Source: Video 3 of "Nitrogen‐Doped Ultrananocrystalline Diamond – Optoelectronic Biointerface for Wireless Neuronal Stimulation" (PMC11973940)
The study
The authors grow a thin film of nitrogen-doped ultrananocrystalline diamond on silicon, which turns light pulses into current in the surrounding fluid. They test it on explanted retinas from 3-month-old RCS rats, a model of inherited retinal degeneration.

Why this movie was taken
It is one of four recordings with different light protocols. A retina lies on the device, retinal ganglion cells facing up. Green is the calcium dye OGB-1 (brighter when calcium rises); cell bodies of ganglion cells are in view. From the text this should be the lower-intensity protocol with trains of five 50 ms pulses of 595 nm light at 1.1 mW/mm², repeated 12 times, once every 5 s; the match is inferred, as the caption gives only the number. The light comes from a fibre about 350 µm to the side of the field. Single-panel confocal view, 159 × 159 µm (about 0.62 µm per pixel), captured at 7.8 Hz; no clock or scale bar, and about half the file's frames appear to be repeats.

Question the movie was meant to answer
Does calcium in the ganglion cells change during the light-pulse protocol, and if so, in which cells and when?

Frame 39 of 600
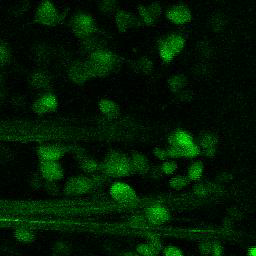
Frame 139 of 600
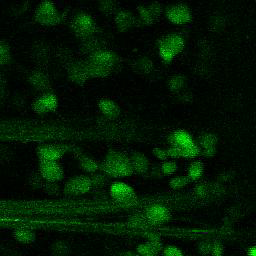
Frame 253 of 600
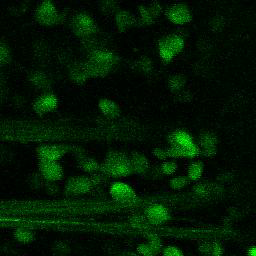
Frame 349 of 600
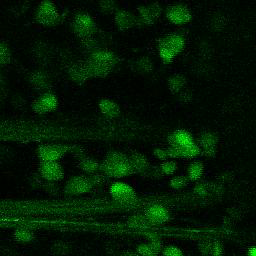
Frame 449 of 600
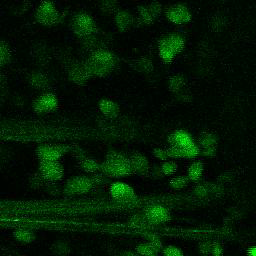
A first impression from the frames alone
Two cells under the same light show different calcium time courses: one peaks early and declines during the train, the other stays high until about its end. Averaged over twelve trains, the main soma starts to rise 25-50 ms after light onset, peaks by about 0.2 s and falls while pulses continue. The dim soma stays high until about 0.6 s. If diamond current drove both directly with the same waveform, a simple expectation would be similar input timing. The contrast resembles transient versus sustained ganglion cell types, or direct versus synaptic drive, but different calcium clearance or dye load could also produce it. The early decline is the stronger clue, because slow clearance cannot make calcium fall while input continues unchanged. Spike adaptation, depolarisation block, calcium channel inactivation or synaptic depression can.

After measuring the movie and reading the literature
Some retinal cells also respond when light stops
Two neighbouring ganglion cells on a light-driven diamond electrode do follow different calcium time courses, and a companion movie suggests one reason: the plateau cell brightened after a dim long pulse was switched off in 9 of 12 repeats, as did 3 other cells of 72 under brighter light, though what drives this is untested.

The first reader's observation holds in fluorescence. Stray stimulus light marks every 50 ms pulse in the scan lines and gives timing finer than the frame rate. Over twelve trains, the soma beside the axon bundle starts to brighten about 25 ms after onset, peaks near 0.2 s and fades while pulses continue; the dim soma stays level to about 0.6 s. Late-to-early ratios are 0.65 +/- 0.04 and 1.23 +/- 0.13. The large neighbour does not supply the plateau.

The reading is less firm. With each region's own decay the late drive differs, but with a common decay, or using the drive centroid, several comparisons overlap, and the main soma's upper part and lower rim have different kinetics. In the bright train (Video 4) the order reverses for the whole soma, yet its lower rim equals the dim cell. A permanent transient-versus-sustained label does not fit the dim cell, whose ratio changes from 1.23 to 0.74.

A companion movie gives a lead. With a dim 500 ms pulse (Video 1), the dim cell steps up after light-off in 9 of 12 trials; the other three are those with a clear onset response. With the bright 500 ms pulse (Video 2), 3 of 72 regions step up at light-off, two without an onset response and one mixed. A null window gives 0 of 144. But none of the four cells passes in both movies.

What this says about Video 3 is inference. Onset-only, offset-only and combined models fit the dim cell almost equally, onset-only slightly best, and its first rise precedes the end of the first pulse. In Video 4 a late-onset and an offset account of the three other cells are indistinguishable. Offset delays are fitted near zero to 7 ms, but raw bins show clear rises only 20-50 ms after light-off, so direct and synaptic drive cannot be separated.

The device offers a candidate cause: its photocurrent reverses at light-off, and onset peaks in 50 ms trains are about half those of 500 ms pulses in saline. The main cell's decline therefore need not be neuronal. This is untested, as are blockers and a no-film movie; the bare-silicon figure was read only by caption.

The paper merges onset and offset within 1.5 s. The nearest opened work reports OFF-like responses at the end of photovoltaic trains in RCS retina. What is left is a small set of light-off calcium responses in one retina: a new case of a known kind. Patch recording at both edges, with blockers, would decide.

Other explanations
1. Desensitisation, spike adaptation, synaptic depression or depolarisation block in main (about 20%). For: deconvolved events collapse after the first one or two pulses. Against: does not explain dim's light-off step in Video 1. A permanent transient/sustained label does not fit dim, whose ratio goes from 1.23 to 0.74 with intensity.
2. Near-threshold or repeated recruitment of dim by onsets (about 20%). For: clear onset response in only 3 of 12 trials at low intensity; ON-only model fits Video 3. Against: no account of the 9 light-off steps. May act together with the best explanation.
3. Clearance and nuclear versus cytoplasmic dye (about 10% as whole cause of the contrast). For: own-decay constants in main are 1.20 s in the upper part and 0.36 s in the lower rim; drive measures overlap under several choices. Against: raw ratios of all main regions stay below dim, and clearance cannot make a light-off rise.
4. Stray light or glow from neighbours: rejected for Videos 1 and 3. Leak about 0.8 grey level; gap and large soma do not follow dim.
5. Residual photoreceptor OFF vision, or network-mediated OFF drive: open (about 5% as whole cause of the contrast; not excluded as the cause of the light-off responses). The paper states there is no intrinsic light response and no calcium flux on bare silicon, but that control used 500 ms pulses at 1.1 mW/mm2 only. The offset delay here is too uncertain to exclude it.

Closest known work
Nearest: PMC5816604 (opened, passages). RCS retinas on photovoltaic arrays show desensitisation during 20 Hz trains and a prolonged response to the last pulse, called an excitatory OFF response. Same: rat model, cell variety, end-of-train effect. Different: 4 ms pulses and spikes. Left as new here: calcium steps after light-off of a 500 ms pulse in 4 of 72 ROIs on a capacitive diamond film, each in 1 of 2 single-pulse movies.
PMC8284336 (opened, passages): electrical ON and OFF ganglion cells in RCS retina from photovoltaic white noise. Different: no calcium, no long-pulse offset.
PMC5840349 (opened, passages): photoelectric nanowires on blind mouse retina; about 30% sustained, the rest transient, ON only. Same: transient/sustained contrast. Different: no OFF responses.
PMC9407683 (opened, passages): fewer spikes to later pulses at 20 Hz in isolated mouse retina. Same: early decline. Different: biphasic current pulses, no calcium.
PMC11070775 (opened, passages): calcium imaging of RCS rat retina with subretinal stimulation; no onset/offset split in the passages read.
PMC4931047 and PMC4082997: tried, not in the open collection, so an earlier report there cannot be excluded.

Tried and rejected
Repeated frames (none), saturation, drift (no positive control), bleed-through, stray light as the source of the plateau. Separating onset from offset drive within 50 ms trains: failed in Videos 3 and 4. Robust drive difference by deconvolution: depends on decay constant and soma region. x25 y236 looked like an OFF cell in the maps but did not rise at offset in its line-timed trace and failed the test. x105 y57 reached t=3.4 in Video 1, below the cut. The offset-step test is biased against cells with a large decaying onset response, so it can miss offset responses in main or dim. Fitted delays assume a 25 ms rise and fixed leak; several intervals include negative delays.

